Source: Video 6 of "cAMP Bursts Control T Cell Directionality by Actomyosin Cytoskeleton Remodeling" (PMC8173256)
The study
The authors film human CEM T cells, a lymphoblastic line, on glass coated with the chemokine CXCL12 and the adhesion molecule VCAM-1. They ask which signals inside the cell are involved when it changes shape or direction, following cAMP, calcium, actin and myosin.

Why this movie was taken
It is one of the recordings of cAMP and cell shape in single living cells. The cell was transfected with TEpacVV, a FRET sensor of cAMP. The left panel is transmitted light; the right panel is the sensor's Turquoise/FRET ratio in false colours, where a higher ratio means more cAMP and red marks high levels. Only transfected cells carry the sensor. No drug or uncaging is mentioned for this recording. Wide-field imaging at 37°C, one frame every 10 s; the printed clock (min:s) runs from 00:00 to 17:30. Scale bar 10 µm.

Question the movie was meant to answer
Does the cAMP level in the cell vary over time or from place to place, and is there any relation to the cell's shape?

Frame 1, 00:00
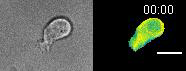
A CEM T cell is crawling, or ready to crawl, on a surface that supplies two cues. CXCL12 acts through CXCR4, a largely Gi-coupled receptor that promotes polarity and can restrain adenylyl cyclase, while VCAM-1 gives the integrin VLA-4 (α4β1) a foothold. In migrating T cells generally, actin polymerisation pushes the front and myosin II contracts the rear. cAMP, made by cyclases and broken down by phosphodiesterases, can tune both through PKA and Epac. Here cAMP binding opens TEpacVV and lowers its FRET, so the ratio reports free cAMP. With no drug or uncaging mentioned, the recording asks whether the cell's own cAMP fluctuates, and whether it does so with shape.

The cell is already polarised: a rounded, thick body about 10 µm across tapers into a low, ragged extension that barely refracts light, so it is thin and probably spread on the substrate. That could be a lamellipodial front or a trailing, adherent uropod; only movement will tell. cAMP appears intermediate, with no high-level zone. The ratio is somewhat higher at the body's rim and along the extension's core, and lower in a round region of the body, possibly the nucleus, and at the extension's margins, where thin cytoplasm gives weak signal and less reliable ratios.

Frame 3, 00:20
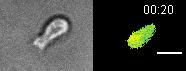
The cell appears to be pushing its extension forward and drawing the body after it, which favours the extension being the front rather than a trailing uropod. Within the first 10 s it broadens and throws out fine spikes; by 20 s its tip lies roughly 2 µm ahead of its starting position, while the opposite end of the body has followed by about 1 µm and the body has narrowed. Actin polymerisation, gripped through VLA-4 on VCAM-1, is the probable driver, with cortical myosin II perhaps squeezing the body.

cAMP remains intermediate, without a clear whole-cell rise. The ratio stays somewhat higher in the forward part than in the body, a possible shallow gradient that accompanies protrusion but need not cause it. The last image appears defocused and its sensor outline omits part of the body, so neither the lost bright rim nor the smoother ratio can be read as a cAMP change, and some narrowing may be optical.

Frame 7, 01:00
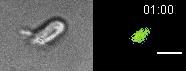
The T cell has stopped extending its original tip but is still bringing up its rear, and it opens a second direction of protrusion. The tip advances little beyond its 20 s position, while the rear follows by about 1 µm and the narrow neck fills, leaving an even cylinder; cortical myosin II is a likely driver. A fine spike appears on one flank near the front by about 40 s, and by 01:00 the cell holds out a process some 5 µm long. New actin polymerisation is the probable cause, though a retraction fibre is possible.

cAMP stays intermediate. In the sharper images the sensor fills a broad front, suggesting a thin lamella, and a band of higher ratio persists just behind its margin, with another at the rear rim. This front-and-rear pattern replaces the simple gradient suggested earlier, and it precedes the new process, whose own cAMP is unreadable. The shrunken sensor area at 01:00 reflects defocus, not a fall in cAMP.

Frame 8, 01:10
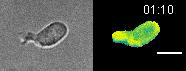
The T cell is turning the side process into a true protrusion and is probably shifting its front toward it. The process now contains enough cytoplasm for the sensor to fill a lobe several micrometres wide, with a ragged, divided tip, so the retraction fibre suggested earlier is unlikely. Branched actin polymerisation probably widens it, with VLA-4 perhaps anchoring it on VCAM-1. The original tip beside it has rounded into the body, now a broad ovoid joined to the process by a narrow neck, while the rear has barely moved; some of the apparent widening comes from restored focus.

cAMP has no high-level zone, but the ratio is higher in the process, at the former front and at the rear rim than in the central body, where the nucleus may lie. Because the process was unreadable at 01:00, this need not be a new rise. The higher and lower ratios on its opposite edges could reflect movement between channel exposures or weak signal, so a gradient across it is doubtful.

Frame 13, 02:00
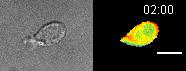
The T cell is raising cAMP throughout its cytoplasm while its new process loses volume. The ratio first climbs in the process at 01:20, while that is still full, then through the body from 01:30, with high zones at the process base and rear rim by 02:00. The rounded, probably nuclear region rises too but stays lowest. Images of similar focus (01:10 and 01:50) differ clearly, and gradual bleaching fits poorly with a rise after a flat first minute, so this is probably real cAMP. With no drug reported, synthesis has presumably outpaced phosphodiesterase breakdown. The uneven opposite edges may still reflect channel misalignment.

From 01:30 the sensor-filled lobe shortens by about 3 µm and merges into a teardrop-shaped body, leaving a thin, ragged process visible in transmitted light; the rear hardly moves. Cortical contraction or weakened actin support could explain this. The suggested front shift has therefore not consolidated. cAMP rises slightly before withdrawal, but one sequence cannot establish cause.

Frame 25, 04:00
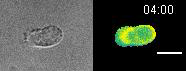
The T cell is bringing cAMP back down, then protruding again. cAMP stays high through 02:20, falls by 02:40 and reaches its low around 03:10-03:40, first in the cytoplasm as a whole and most obviously in the probably nuclear region. The 02:00 and 03:00 images have similar focus yet clearly different ratios, and this return to lower values strengthens the case for a transient cAMP rise rather than bleaching. Phosphodiesterases have probably overtaken synthesis, perhaps helped by CXCR4-Gi signalling.

The cell withdraws most of its thin process and is roundest around 02:30-02:50. The same side then creeps outward while cAMP is still falling, and from 03:20 it pushes out a broad lobe, with a waist at 03:40; by 04:00 the front has advanced 3-4 µm from its most withdrawn position and the rear has followed by 1-2 µm. Polarity was therefore paused, not lost. Renewed actin polymerisation is likely. At 04:00 a band of modestly higher cAMP reappears behind the leading margin. The fall begins before re-extension, mirroring the earlier rise before withdrawal, but this remains correlation in one cell.

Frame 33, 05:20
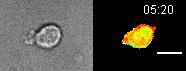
The T cell is raising cAMP a second time, and its front again collapses after the rise begins. The ratio climbs in the band behind the leading margin by 04:10, while the body is still near its low. By 04:30 the lobe has fanned into a thin lamella about 8 µm wide with a high zone, and the body cytoplasm and probably nuclear region have already made about half of their own rise; by 05:10-05:20 cAMP is high nearly everywhere. Focus is similar from 04:30 onward, so the later climb is probably real. Cyclases may act first at the front, where thin cytoplasm has much membrane per volume, but the front leads the body by only about 20 s and free cAMP diffuses quickly, so the lag is tentative. The high and low opposite rims still suggest channel misalignment.

From 04:40 the lamella narrows, and by 05:20 the sensor-filled front has withdrawn 4-5 µm, leaving refractile knobs, either blebs or collapsed ruffles, on a rounded body. Its rear barely moves, so the front is retracting toward the body, probably through lost actin support or myosin II contraction. The repeated order strengthens the association between cAMP and shape, without showing cause.

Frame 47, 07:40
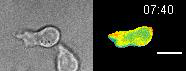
The T cell is clearing its second cAMP rise and then restarting its front, completing another cycle. cAMP is still high at 05:40, falls through 06:10 and reaches its low around 06:50-07:10, most clearly in the probably nuclear region. The 05:20 and 07:40 images are similarly sharp yet differ in ratio, so defocus in between does not explain the fall. Phosphodiesterase breakdown has probably overtaken synthesis.

The cell stays compact while cAMP falls, with a small rear knob, perhaps a uropod remnant. A narrow lobe has emerged on the original front side by 07:10 and fans into a ragged lamella by 07:40, advancing about 6 µm in 50 s; the knob disappears and the rear follows by about 2 µm. Actin-driven protrusion has probably resumed along a retained polarity axis. By 07:40 cAMP is again higher toward the leading tip, and the body is already recovering from its low: its cytoplasm has regained roughly a quarter to a third of the fall and the probably nuclear region about half.

A neighbour without detectable sensor approaches the rear and nearly touches it at 07:40. The lobe formed while a gap remained, so contact did not trigger it.

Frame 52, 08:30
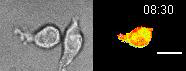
The T cell is raising cAMP a third time, and again its front gives way after the rise starts. The ratio climbs steeply at the lamella's tip by 08:00 while the body, still at an intermediate level, changes little; the body follows from 08:10, and by 08:30 cAMP is high even in the probably nuclear region. The front leads by only about 10-20 s, so its higher level is more secure than its earlier timing. Local synthesis near the leading membrane, with diffusion slowed by cAMP-binding proteins, could explain it, though thin-edge ratio errors may exaggerate it.

The lamella advances about 1 µm and holds until 08:00, then narrows; its sensor-filled part withdraws about 5 µm by 08:30, leaving a thin, beaded process that probably still adheres. The body rounds up while its rear stays put, consistent with lost actin support or myosin II contraction.

The neighbour reaches the rear around 08:10, then slides alongside. Contact cannot have started the earlier frontal rise, but may have added to the later one. The three peaks lie roughly 3 min apart, suggesting an intrinsic rhythm.

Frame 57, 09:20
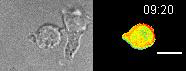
The T cell passes its third cAMP peak and begins clearing it while still retracting its front. cAMP is highest around 08:40-08:50, especially in the shortening process, then eases from 09:00; by 09:20 it has dropped in the process and most clearly in the probably nuclear region. Focus changes at 09:20, but the decline is already visible in the better-matched images before it. Phosphodiesterases have probably overtaken synthesis again. The persistently high upper and low lower edges fit channel misalignment, so the high rear rim is doubtful too.

The beaded process withdraws about 5 µm to a small knob on a nearly round body, whose rear barely moves. Retraction thus continues into the early fall in cAMP, suggesting that re-protrusion needs cAMP to fall further or follows it with a delay.

The neighbour crawls on past the rear, spreading a broad front; a fine bridge appears to join the cells at 09:20. cAMP falls with the neighbour still alongside, so its proximity does not sustain the rise.

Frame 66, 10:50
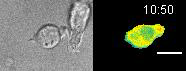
The T cell is clearing its third cAMP rise and, as cAMP falls, protruding from its former rear, so its polarity appears to be reversing. The ratio drops through 10:00 and is low by about 10:20, most clearly in the probably nuclear region, consistent with phosphodiesterases outpacing synthesis. It settles above the two earlier low points, so the fall is shallower this time.

The old front's knob is absorbed into the rounded body by 10:20. A corner appears on the opposite side at 10:00 and grows into a blunt lobe, carrying that edge about 3 µm outward by 10:50, while the body barely moves. Renewed protrusion again follows a cAMP fall, but the retained axis suggested earlier no longer holds. By 10:40 the ratio is higher in the lobe than in the body, as in earlier fronts.

The lobe grows at the bridge to the neighbour, which is crawling away with its tail still alongside. Contact may therefore have oriented actin assembly, or the neighbour may be pulling out a tether. The fine spike at the old front at 10:50 could be a retraction fibre.

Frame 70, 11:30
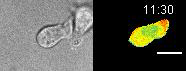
The T cell is turning the lobe at its former rear into a working front, which completes its polarity reversal, and cAMP is climbing there first. Cytoplasm fills the neck, giving a club-shaped cell. By 11:30 the lobe is a broad, thin fan whose sensor-filled tip has advanced 2-3 µm. The probably nuclear region shifts the same way, the opposite edge follows by 1-2 µm, and the old front's spikes are drawn in. This coordinated movement makes a pulled tether unlikely. Actin polymerisation probably drives the fan, with myosin II retracting the new rear.

The ratio rises steadily in the lobe to a high zone at its tip, with a smaller rise in the body; the probably nuclear region remains lowest. The elevated zone is several micrometres deep, so channel misalignment alone cannot explain it. High cAMP therefore relocates with the front, and at this stage coexists with protrusion.

The fan spreads along the departing neighbour's flank, so contact may steer it or stimulate local cAMP synthesis.

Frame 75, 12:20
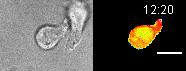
The T cell is going through a fourth front-first cAMP rise, and its new front is collapsing in turn. cAMP was already high at the fan's tip when the fan began narrowing at 11:40-11:50. It then fills the whole process from 12:00 and climbs steeply in the body cytoplasm. The probably nuclear region has been rising all along rather than trailing the body; it remains the lowest part but is high by 12:20. Because the high zone moved when the front did, this pattern seems to belong to the front rather than to one fixed end of the cell. The most extreme values at the narrow tip are less reliable.

The sensor-filled fan first draws out into a thin strand at 11:50 that overlaps the body of the neighbour, which carries no detectable sensor, so the cell's process probably runs over or under it. The tip then withdraws about 5 µm by 12:20, leaving a ragged process. The body rounds up and its opposite edge bulges slightly outward, so cytoplasm is probably flowing back as actin support weakens or myosin II contracts. The reversal called complete at 11:30 has therefore not consolidated.

The neighbour no longer moves away but swings back and stays against the process, so contact or pulling may contribute to the strand and the rise.

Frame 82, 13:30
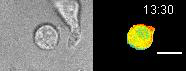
The T cell passes its fourth cAMP peak and begins clearing it while finishing the withdrawal of its second front. The ratio stays high until about 12:40, then falls by 13:00 and keeps easing to 13:30, most clearly in the probably nuclear region. Phosphodiesterases have probably overtaken synthesis. The remaining process stays highest, though its strongest values are unreliable in so little cytoplasm, and the fixed high and low edges still fit channel misalignment.

The sensor-filled tip draws back another 4-5 µm, leaving a small knob on a nearly round body whose opposite edge barely moves. Lost actin support or cortical contraction therefore continues into the cAMP fall, as in the third cycle. No new front has formed, and cAMP is not yet at its usual low.

The process still appears to adjoin the neighbour at 13:00, and a gap opens later, so losing contact probably did not start the fall. Peaks now come about 3-4 min apart, supporting an intrinsic though imprecise rhythm.

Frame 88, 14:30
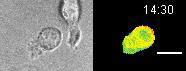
The T cell is switching its front back to the side it originally led with, after clearing more of its fourth cAMP rise. The ratio eases by 13:40-13:50, mainly in the old knob and the probably nuclear region, then stays fairly flat. A focus change accompanies the first drop, but later images are better matched, so re-protrusion begins at a modest, steady cAMP level.

The knob is absorbed by about 14:00. A ragged process shows on the opposite side by 13:50; cytoplasm fills it from 14:10, and by 14:30 the sensor-filled lobe has advanced about 3 µm. Actin polymerisation probably drives it, but the body has not yet followed. The neighbour's tail lies across a gap on the far side, so contact with it is unlikely to have triggered this front.

Unlike earlier fronts, the lobe has lower cAMP than the body, although the misalignment-prone low edge lies here. A high-cAMP tip therefore seems unnecessary for starting protrusion, and may develop only later as the front spreads.

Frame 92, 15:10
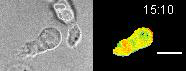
The T cell is consolidating its returned front, and a fifth local cAMP rise is starting inside it. The lobe lengthens steadily by 3-4 µm in 40 s, with ragged thin spikes reaching beyond the sensor-filled cytoplasm. The rear follows by less than 1 µm, so the cell draws out into a rounded body, a neck and a flared front. Actin polymerisation probably outpaces myosin II-driven retraction of the rear.

The ratio in the lobe starts below that of the body, matches it by 14:50 and exceeds it from 15:00, with a high zone a few micrometres behind the margin. The body stays nearly flat and the probably nuclear region low. The high zone lies inside the lobe, so edge misalignment does not explain it; the low patch at the margin is less reliable.

Protrusion therefore came first here, supporting the idea that the high-cAMP zone develops as a front matures, perhaps through local cyclase activity. The first neighbour remains across a gap on the far side. A second, out-of-focus cell has come to lie a few micrometres ahead of the front, but no contact is visible. Collapse has not begun.

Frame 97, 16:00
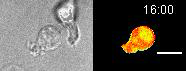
The T cell is spreading its fifth cAMP rise from front to body, and the front gives way as this happens. The high zone fills most of the lobe at 15:20, while the lobe still holds its full length but narrows. The ratio starts to climb in the body at 15:20 too, and is high nearly everywhere outside the probably nuclear region by 15:50, where it levels off; that region rises with the body but stays lowest. Focus shifts between 15:20 and 15:30, but the rise begins before the shift and continues in the matched images after it, so it is probably real.

The sensor-filled tip withdraws about 3-4 µm between 15:20 and 15:50, leaving a short process with refractile knobs, either blebs or collapsed ruffles. The body rounds and its rear bulges outward by under 1 µm, which suggests cytoplasm flowing back as actin support weakens or myosin II contracts. The first neighbour lies near the opposite side, and the second cell stays a few micrometres ahead of this front without visible contact, so contact is an unlikely trigger, though a brief touch by a thin spike cannot be excluded. This front began with low cAMP, yet collapsed after the usual front-first rise. That strengthens the link to collapse without proving cause.

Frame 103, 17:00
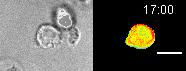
The T cell passes its fifth cAMP peak and starts clearing it while absorbing its collapsed front. The ratio stays high until about 16:20, drops first in the cytoplasm by 16:30, when the probably nuclear region has barely changed, and is lower nearly everywhere by 17:00. Focus changes late, but the decline starts while focus is still similar, so phosphodiesterases have probably overtaken synthesis again. The fixed high and low rims still fit channel misalignment. This peak follows the fourth by a little over 3 min, in keeping with the earlier spacing.

The sensor-filled process withdraws another 2-3 µm, leaving a blunt corner on a rounded body, and its ragged remnants are nearly gone by 17:00. The opposite side hardly moves, so retraction again continues into the fall, probably through cortical contraction or lost actin support. No new front has formed, and cAMP may not yet be at its low.

The neighbour's body moves closer and nearly touches by 17:00, after the fall began, so that approach did not start it.

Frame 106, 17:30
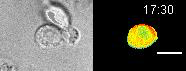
The T cell is clearing its fifth cAMP rise and has fully absorbed its old front, and it may be starting a new one on the opposite side. The ratio eases further in the cytoplasm and falls most clearly in the probably nuclear region, as expected if phosphodiesterases still outpace synthesis. The high rim persists where channel misalignment has placed it throughout.

The last corner of the old front merges into a smooth ovoid by 17:20. By 17:30 the sensor-filled edge opposite comes to a point about 1 µm further out, beside a small rounded lobe in transmitted light. This could be early actin-driven protrusion or a bleb, or partly belong to the neighbour, which now presses against this side and could be orienting it.

Across the movie, cAMP rose and fell five times without reported stimulation, usually front first and around front collapse, with protrusion resuming after cAMP fell. This supports a link between cAMP and shape in this cell, but only perturbation could show cause.

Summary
The T cell crawls on CXCL12 and VCAM-1 by repeatedly building and collapsing a front. Actin polymerisation probably pushes out each lobe, VLA-4 probably grips VCAM-1, and loss of actin support or myosin II contraction probably pulls the front back; none of these was imaged. cAMP reflects the balance between cyclases and phosphodiesterases, and CXCR4-Gi may restrain synthesis.

With no reported stimulation, cAMP peaked five times, near 02:10, 05:20, 08:45, 12:40 and 16:00. In each cycle the early rise came in the front about 10-30 s before the body; the probably nuclear region stayed lowest but did not consistently lag. From the second cycle on, the cell was longest 50-60 s before each peak, so its front was already withdrawing as whole-cell cAMP climbed, and retraction continued into the fall. The cell then rounded, and a new lobe formed late in the fall or at the low (about 03:20, 07:10, 10:00, 13:50). The third new front formed at the former rear and the fourth on the original side. These reversals and collapses left the body close to where it began.

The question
The movie answers partly. cAMP clearly varies over time: 03:00 and 04:00 are lower than 02:00, 05:20 and 08:30, and similarly focused pairs (02:00/03:00, 05:20/07:40) exclude defocus as the only cause. It also varies from place to place: high zones inside the front at 08:00, 11:30 and 15:00 move with the front. Rim differences are unreliable because they keep a fixed orientation, suggesting channel misalignment.

cAMP is related to shape with a steady delay: elongation comes first, cAMP rises as the front fails, and re-protrusion starts as cAMP drops. The relation is not simple, because high frontal cAMP coexists with protrusion at 11:30. One unperturbed cell cannot show which drives which. In one cell of a companion recording, releasing caged cAMP analogue with light was followed within about a minute by front collapse and rounding, whereas an illuminated control cell kept its front; so a cAMP rise may be enough for collapse.

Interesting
1. The peaks come about 3-4 min apart. This could reflect delayed feedback between cyclases, PKA and phosphodiesterases, or a cycle driven by protrusion itself; in other migrating cells PKA regulates protrusion-retraction cycles through RhoA and RhoGDI (PMC9361040). Five peaks make me moderately sure. Test: record many cells, then inhibit phosphodiesterases or block actin assembly.

2. The high-cAMP zone follows the front through reversal, and at 14:30-15:00 protrusion comes first. Front spreading may therefore activate local cyclases. I am moderately sure of the order but unsure of the cause; the front's lead is only one to three frames and thin-edge errors remain possible. Test: use a cAMP-insensitive sensor, membrane-targeted sensors, faster imaging and local cAMP uncaging.

3. Both low points and peaks drift upward: the ratio at 14:30 exceeds that at 04:00, the 16:00 peak is the highest, and at 17:30 cAMP has not returned to its early level. The cell may be accumulating cAMP or losing Gi restraint as CXCR4 desensitises. My confidence is low, because bleaching of the FRET acceptor would also raise the ratio. Test: image less often, use a cAMP-insensitive control, and calibrate with forskolin plus IBMX at the end.

